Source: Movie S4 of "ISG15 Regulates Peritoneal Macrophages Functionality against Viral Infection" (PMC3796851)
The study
The authors compare cells from normal mice and from mice lacking ISG15, a small ubiquitin-like protein induced by interferon. They examine how the cells respond to viruses, mainly vaccinia virus, and how macrophages handle particles and infected cells.

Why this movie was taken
It is one of a set testing uptake of inert particles by macrophages of both genotypes, with or without type I interferon pretreatment. This one shows resident peritoneal macrophages from ISG15−/− mice; the caption mentions no interferon, so they are presumably untreated. No virus is mentioned. The cells, in a chamber slide, were given 1 µm latex beads labelled with GFP (green), about 10 per cell. Green marks beads, not a cell structure; the grey transmitted-light (phase-contrast) image shows the cells. Single panel, live imaging on a confocal system. The printed clock runs from 0 to about 1 h 32 min over 112 frames, about 50 s apart if evenly spaced (the caption says 2 hours, the methods every 10 min). Scale bar 75 µm.

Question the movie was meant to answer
What happens between these macrophages and the beads over time, and how much bead uptake, if any, is there?

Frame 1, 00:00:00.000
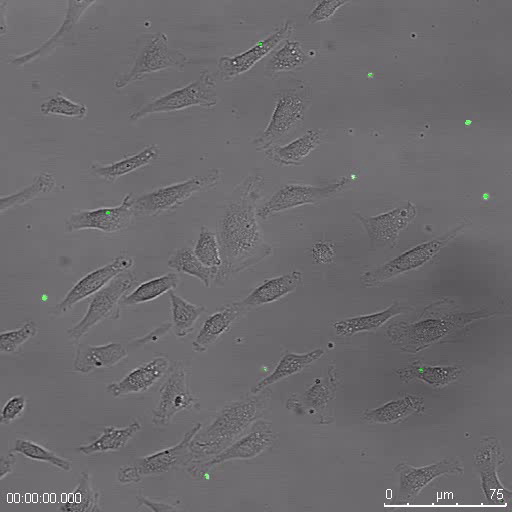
These are resident peritoneal macrophages, phagocytes that crawl over a surface and sample it with thin, actin-driven protrusions. Bare latex carries no antibody, so uptake normally begins when scavenger-type receptors (PMC2527561), or serum proteins stuck to the bead, tether it to the membrane. Actin then pushes the membrane around the bead, the phagosome seals, and motors usually carry it toward the nucleus. These cells lack ISG15, so the experiment asks whether they can still do this without that protein and, presumably, without interferon priming.

At time zero about forty macrophages are attached and well spread. Most are elongated, with granular, vesicle-rich bodies and thin lamellae or drawn-out tails, the form of polarised, probably migratory cells; one small cell remains rounded. Only about ten bead signals are visible, far fewer than the nominal ten per cell, although each spot looks wider than 1 µm and could be a small clump or bloom. Most lie away from cells, one touches the tip of an elongated cell, and three overlie cell bodies. Those three may be engulfed or merely bound on top, which one view cannot separate. Round dark particles without label also lie free and on a few cells. The labelled bead on the upper elongated cell is itself dark in transmitted light, so some of these are probably beads outside the fluorescence section rather than cell granules.

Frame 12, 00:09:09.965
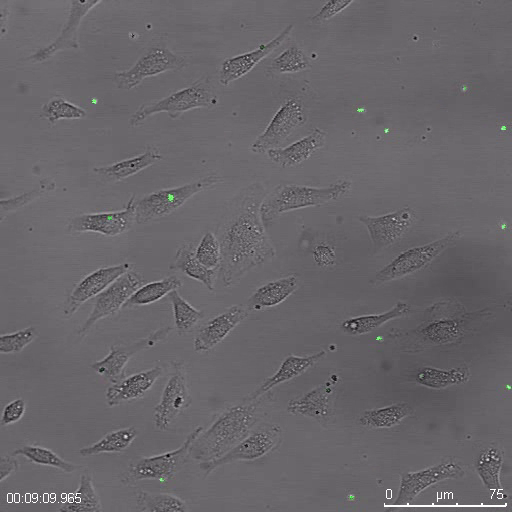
Macrophages are already holding a few beads and drawing some inward, while most labelled beads drift past. In the left-hand cell, label stays over the same part of the body for nine minutes, as expected of a bead that is firmly bound or already in a phagosome. The upper elongated cell also keeps its bead, but the label fades as the particle's dark core deepens. This fits a bead sinking below the fluorescence section, so unlabelled dark particles on cells are probably beads too. Label on the third, lower-right cell weakens beside a bright vesicle without clearly leaving.

The small lower-central macrophage shows active handling. It carries a dark particle about 18 µm from its tail toward its body in roughly four minutes. Some 4 µm per minute fits inward actin flow under bound receptors or motor transport, though the view cannot say whether the particle is on the surface or inside. Another dark particle has just arrived at the lower edge of the central macrophage.

Beads outside cells change position between frames by distances that fit Brownian motion and drift, so they are suspended. The bead at the elongated cell's tip is gone, so that contact probably did not tether it, and a bright bead over a left-centre cell is only a candidate. The macrophages extend and retract their edges with little net travel.

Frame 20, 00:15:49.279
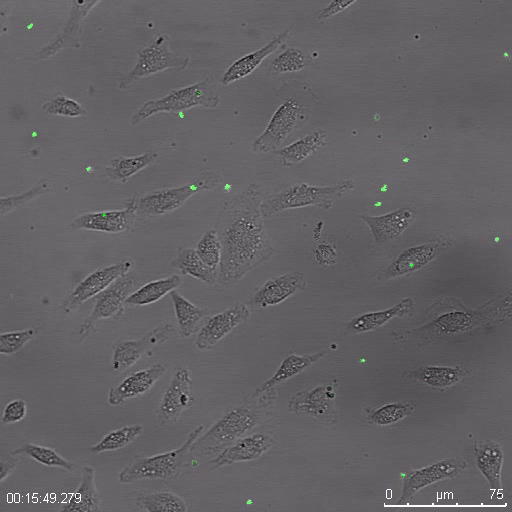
A macrophage near the upper left has probably caught a bead clump and begun to pull it in. A labelled clump reached the thin lamella at its apex at about 11:40. Label had almost gone 50 seconds later, and by 14 minutes a dark doublet sat at that apex and was moving toward the body. One blurred frame breaks the track, but the simplest reading is that the clump settled onto the lamella, left the fluorescence section and was drawn inward by the cell's actin.

The upper elongated macrophage does the same. Its label disappears by about 13 minutes, yet the dark particle stays and slides several micrometres toward the thick part of the cell. The left-hand cell keeps its label with only a small shift. The elongated cell on the right has bead signal over its body by 14:59 and still at 15:49, soon after free beads passed close by; two frames fit tethering or early engulfment. The small lower-central and central macrophages keep their dark particles, one beside the vesicles and one at the lower edge.

Other contacts fail. Beads near the left-centre cell shift or vanish within minutes, so that candidate was not held, and label beside another upper-left cell is too new to judge. Loss of label over a macrophage is therefore not the same as loss of a bead.

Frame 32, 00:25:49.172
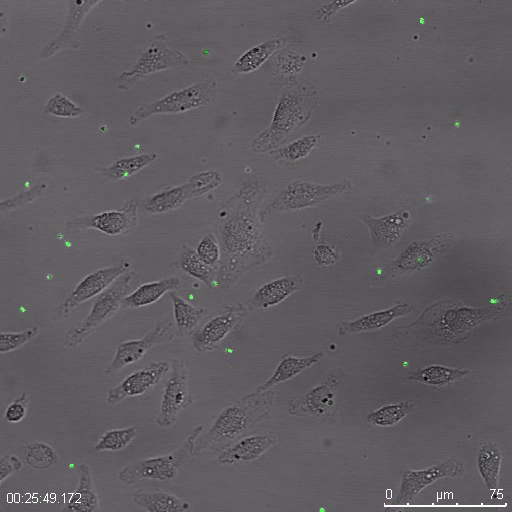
Macrophages keep most of the beads they have caught, even where the fluorescence fades. The right-hand cell's label stays over its body for ten minutes while the cell changes outline, so the bead moves with the cell, either firmly bound or in a phagosome. In the upper-left elongated macrophage, a bead labelled at about 17 to 20 minutes becomes a dark particle that moves inward, and a second dark particle stays at its lower margin. Its upper neighbour has drawn the dark doublet from its apex against its body. The left-hand cell shortens and thickens, and trace label still marks a dark particle at its upper margin, so that bead was retained rather than released.

A labelled bead reached the outer edge of the large flat macrophage at about 17 minutes, and a dark doublet has stayed there since. It is probably bound to the thin lamella, far from the body. A bead over the small left-centre cell appears only at the end, so it is just a candidate.

One lower-left spindle cell turned pale within a single interval at about 21 minutes and then swelled into a smooth round outline, with no bead label on it. A small cell near the top had become pale by the same time. Sudden loss of contrast followed by swelling suggests that the plasma membrane failed, although no marker reports it.

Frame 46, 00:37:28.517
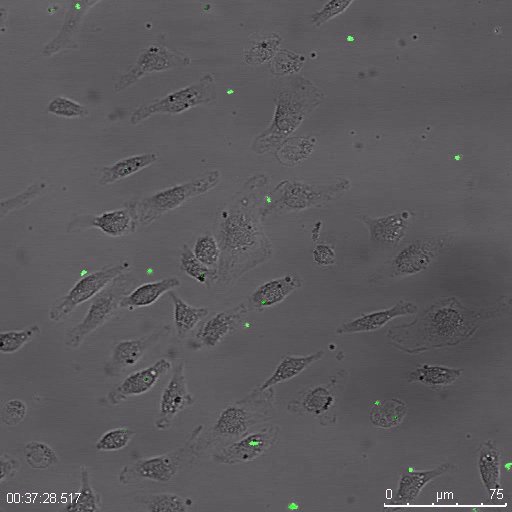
The macrophages are taking hold of more beads, and fluorescence alone undercounts them. The right-hand cell's label fades out by about 34 minutes while a dark core deepens in the same place and stays. The reverse happens in the central macrophage. The particle that has sat dark at its lower edge regains label from about 28 minutes. Movement through the fluorescence section explains both better than bleaching or quenching in an acid phagosome.

The central macrophage also shows capture directly. A labelled clump reaches its tip at about 31 minutes, turns dark by 33, and one particle then moves over the body by 36. A bead appears beside an older dark one in the small spindle cell at the upper left from about 28 minutes and stays. A lower-left-central cell holds label from 34 minutes, and the spread cell at lower right-centre gathers a chain of dark particles at its margin. Sealing cannot be resolved.

Four more cells turn pale and swell between about 30 and 34 minutes, each losing contrast within a frame or two. Two of them already held beads. The lower-right one had carried label since about 20 minutes, and the upper elongated one kept its dark particle. The lower-right ghost then gains another bead on its rim, where passive sticking is likelier. Injury or death now seems likelier than ordinary rounding; its cause is unclear.

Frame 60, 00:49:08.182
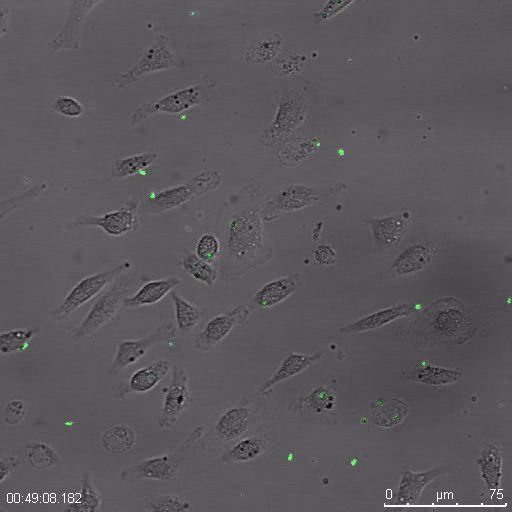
Several macrophages are accumulating beads, mostly as dark cores without label. The upper-left elongated cell now holds about four, the small spindle cell below it three or four, and a cell at the lower-right edge several, all moving with the cell. In the small lower-central macrophage, a labelled clump over the body at 37 minutes has become dark by about 44 and joined two earlier dark particles or clumps. The central macrophage keeps label at its lower edge, so that bead is firmly bound or internalised.

The large flat macrophage is drawing its outlying doublet inward. The pair was about 17 µm from a fixed granule in the body at the start and is nearer 11 µm now, and it regains label as it reaches the thicker part of the cell. This fits centripetal actin flow carrying bound beads from lamella to body, where they rise into the fluorescence section; it weakens quenching as the reason for dark particles.

In the small cell of the left-central pair, label has stayed at the lower margin since about 45 minutes, probably a new capture. A lower-left spindle cell, dense at 39 minutes, turns pale by 40 and then swells, with no obvious bead on it. The lower-right ghost still holds the bead it acquired while intact as well as one on its rim, so only the rim bead looks passively stuck.

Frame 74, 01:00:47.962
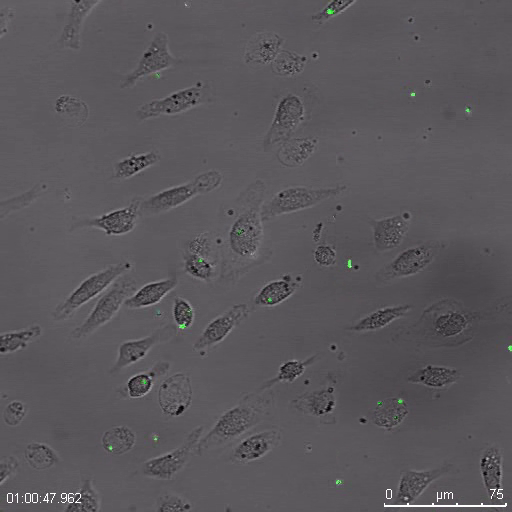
Macrophages go on accumulating beads while others fail abruptly. Three cells lose contrast, each within a single interval of about 50 seconds: the small cell of the left-central pair at about 52 minutes after darkening into a ball, a lower-left cell at about 55, and the small upper-left cell at about 57. A thin, smooth balloon of membrane then expands around the granular remnant. Similar balloons accompany loss of membrane integrity in lytic macrophage death (PMC6294780), although no marker confirms rupture here; stress from imaging or culture is possible.

Beads do not by themselves explain these deaths. The small upper-left cell had no obvious bead, the lower-left one carried a dark clump from before, and the pair's small cell had held a bead whose label now lies at the border with its neighbour. The pale lower-right ghost gains a third bead by 60 minutes and another ghost has one at its edge since about 57. Neither shows protrusion, so these late rim beads probably stuck passively.

Among intact cells, the upper-left elongated and small spindle macrophages each hold about five dark beads. The flat macrophage moves its labelled doublet deep over the body. The central one keeps its lower-edge bead and dark particles within its outline. Of two newly contracted left-central cells, the lower has held label or a dark core since 34 minutes, whereas the small one shows label only at the end.

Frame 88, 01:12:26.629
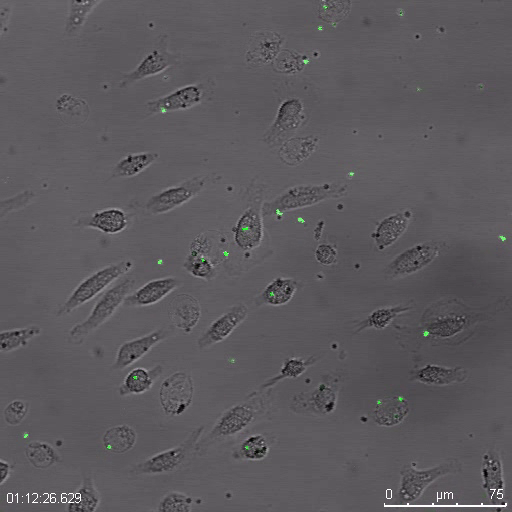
Several intact macrophages now hold multiple beads, and rounding brings some of them back into the fluorescence section. The small lower-central macrophage already had about six dark cores over its body; as it draws into a ball, label appears at several of them in the last two frames. The dark particles were therefore beads, carried upward as the cell thickened. The central macrophage also contracts and rounds, and its label travels with it from the lower edge to a more inward position while dark beads remain within its outline. The large flat macrophage keeps its labelled doublet deep over its body throughout. Engulfment is likely in these cells but remains unproven.

Of the two left-central cells, the lower one keeps its label while it tightens into a ball, relaxes and tightens again, so contraction is reversible and retention survives it. The small one had label for only one frame; it turned pale and ballooned at about 67 minutes, and a dark bead later sits on its rim.

The top spindle cell had a bead over its body since about 30 minutes and another at its tip since about 47. It turned pale and round at about 67 minutes with beads still on it. These beads were captured before injury, so not every labelled pale cell reflects passive sticking.

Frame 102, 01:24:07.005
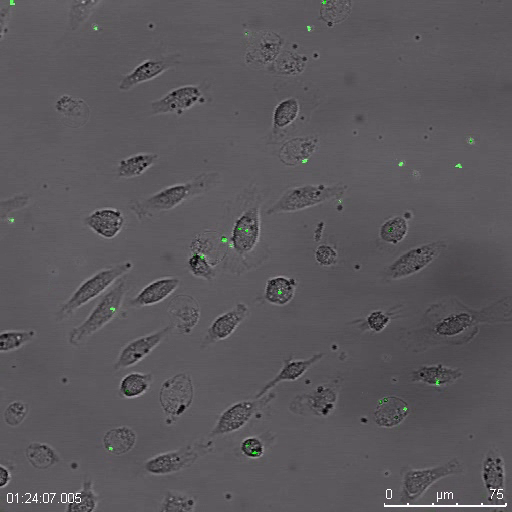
The intact macrophages are holding and repositioning beads they already had, strong support for uptake across many more cells than the label alone suggests. In the large flat macrophage, the two beads of the doublet separate into distinct spots from about 76 minutes. Both stay deep over the body, as expected if each now lies in its own phagosome, perhaps moved along microtubules. Other beads, dark and labelled, lie between this cell and the neighbouring ghost, and a dark one comes to rest against the flat cell's margin.

The small lower-central cell contracts further and brightens at several beads it had held as dark cores, consistent with rounding lifting them into the fluorescence section. The central macrophage stays rounded with one label shifting toward its middle and several dark beads around it. The upper-left elongated and small spindle macrophages add dark beads without label, as does the cell at the lower-right edge, which now holds about nine. The left-hand macrophage rounds with dark particles at its margin.

Brief contacts still fail: label over the large right-hand cell lasts a frame or so, and labels on a left spindle cell and a lower-right cell are too new to judge. Several macrophages contract, one onto thin retraction fibres, but a contracted lower-central spindle cell elongates again, so contraction need not mean death.

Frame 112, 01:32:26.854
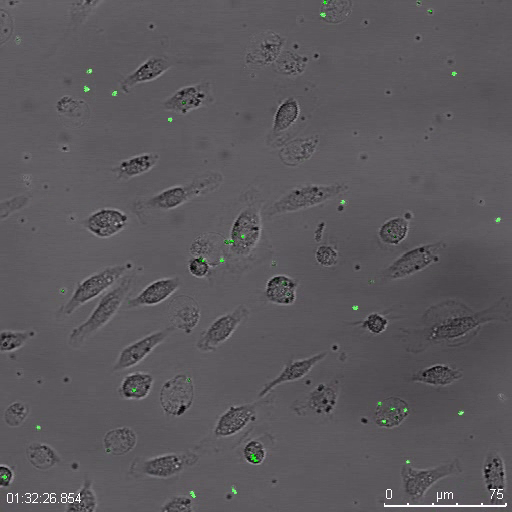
By the end, most intact untreated ISG15−/− macrophages have at least one bead over or at the edge of the cell, and at least six carry about five or more. In the upper-left elongated macrophage, one of about nine dark cores regains label in the last few minutes, confirming that its dark granules include beads. The small spindle cell below it, the lower-right-edge cell and the spread cell at lower right-centre are loaded in the same way with little or no label. The large flat macrophage keeps its two beads deep over the body, the central one shows label at changing positions among several dark beads, and the small lower-central cell retains strong label. Such clustering and movement with the cell favour phagosomes, though sealing remains unresolved and beads on top would look alike.

Label on the left spindle and lower-right cells vanished within two minutes and left no new dark core in the spindle cell, so that was a passing contact. At the flat cell's border with the ghost, dark particles stay attached while label disappears and returns, as expected if focus alone hides bound beads.

The pale lower-right cell gains label at its rim, probably by passive sticking. The left-central pair's darker cell contracts into a ball with beads at its edge, whereas the large right-hand macrophage's compact body elongates again.

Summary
Resident macrophages take up particles by binding them through surface receptors, wrapping them in actin-driven membrane and moving the sealed phagosome inward. At time zero, about forty ISG15−/− macrophages were spread and mostly elongated, with about ten bead signals in view. Beads drifted in suspension and many contacts ended within a frame or two. Those that held often lost label but stayed as dark cores. The small lower-central macrophage carried one from tail to body at about 4 µm per minute in the first ten minutes, and an upper-left cell pulled a clump in from its apex at about 14. The large flat macrophage drew a doublet from its lamella to its body between about 17 and 55 minutes, and the two beads separated by 76. The central macrophage held a bead from 9 minutes, added more from about 31 and carried them inward as it rounded. Dark bead-like spots in the field rose roughly three- to fourfold, mostly over cells.

Meanwhile the population deteriorated. Cells turned pale from about 21 minutes, each typically within a frame or two, and by 92 minutes roughly a dozen were smooth-edged ghosts, probably dead or dying. Others contracted but stayed dense, and some re-extended.

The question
The movie answers this largely. Untreated ISG15−/− macrophages meet beads by chance, keep many of those that settle, and accumulate them over 90 minutes. By the end most intact cells have at least one and at least six have about five or more. The frames at 37, 61 and 92 minutes show this best, in the upper-left elongated, small spindle, central, flat and small lower-central cells. Inward transport and retention while cells change shape favour uptake, but one optical view cannot separate engulfed from firmly attached beads. Counting label alone would miss most captured beads, and counts over ghosts should be kept apart. Without wild-type cells here, the movie cannot show whether ISG15 matters.

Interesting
1. Captured beads lose label yet remain as dark cores, and label can return when a cell thickens or rounds. In the right-hand cell the core darkened as the label fell, so the bead probably sank below the fluorescence section. I am confident that the dark cores include beads, and moderately confident of focus over bleaching or quenching. Full z-stacks, with an antibody against exposed bead GFP and cytochalasin D, would test depth and separate bound from engulfed beads.

2. Macrophages lose contrast within about 50 seconds to two minutes and then balloon, as in lytic rather than classical apoptotic death. Many had no visible bead. Some ghosts keep beads caught while intact, as in the lower-right and top spindle cells, and gain others on their rims. Cells also turn into ghosts in the companion wild-type movie, so this is not unique to the mutant. I am confident of the change in form, less so of death, and cannot assign a cause. Propidium iodide, caspase inhibitors and unilluminated or bead-free controls, in both genotypes, would test it.

3. Contraction can reverse. A lower-central spindle cell was drawn into a compact body on thin fibres at 72 minutes, yet was elongated along the same axis at 92. Retained adhesions may guide respreading under actomyosin control. I am confident of the reversal; the mechanism is a guess. Imaging LifeAct and paxillin, with blebbistatin or a ROCK inhibitor, would test it.

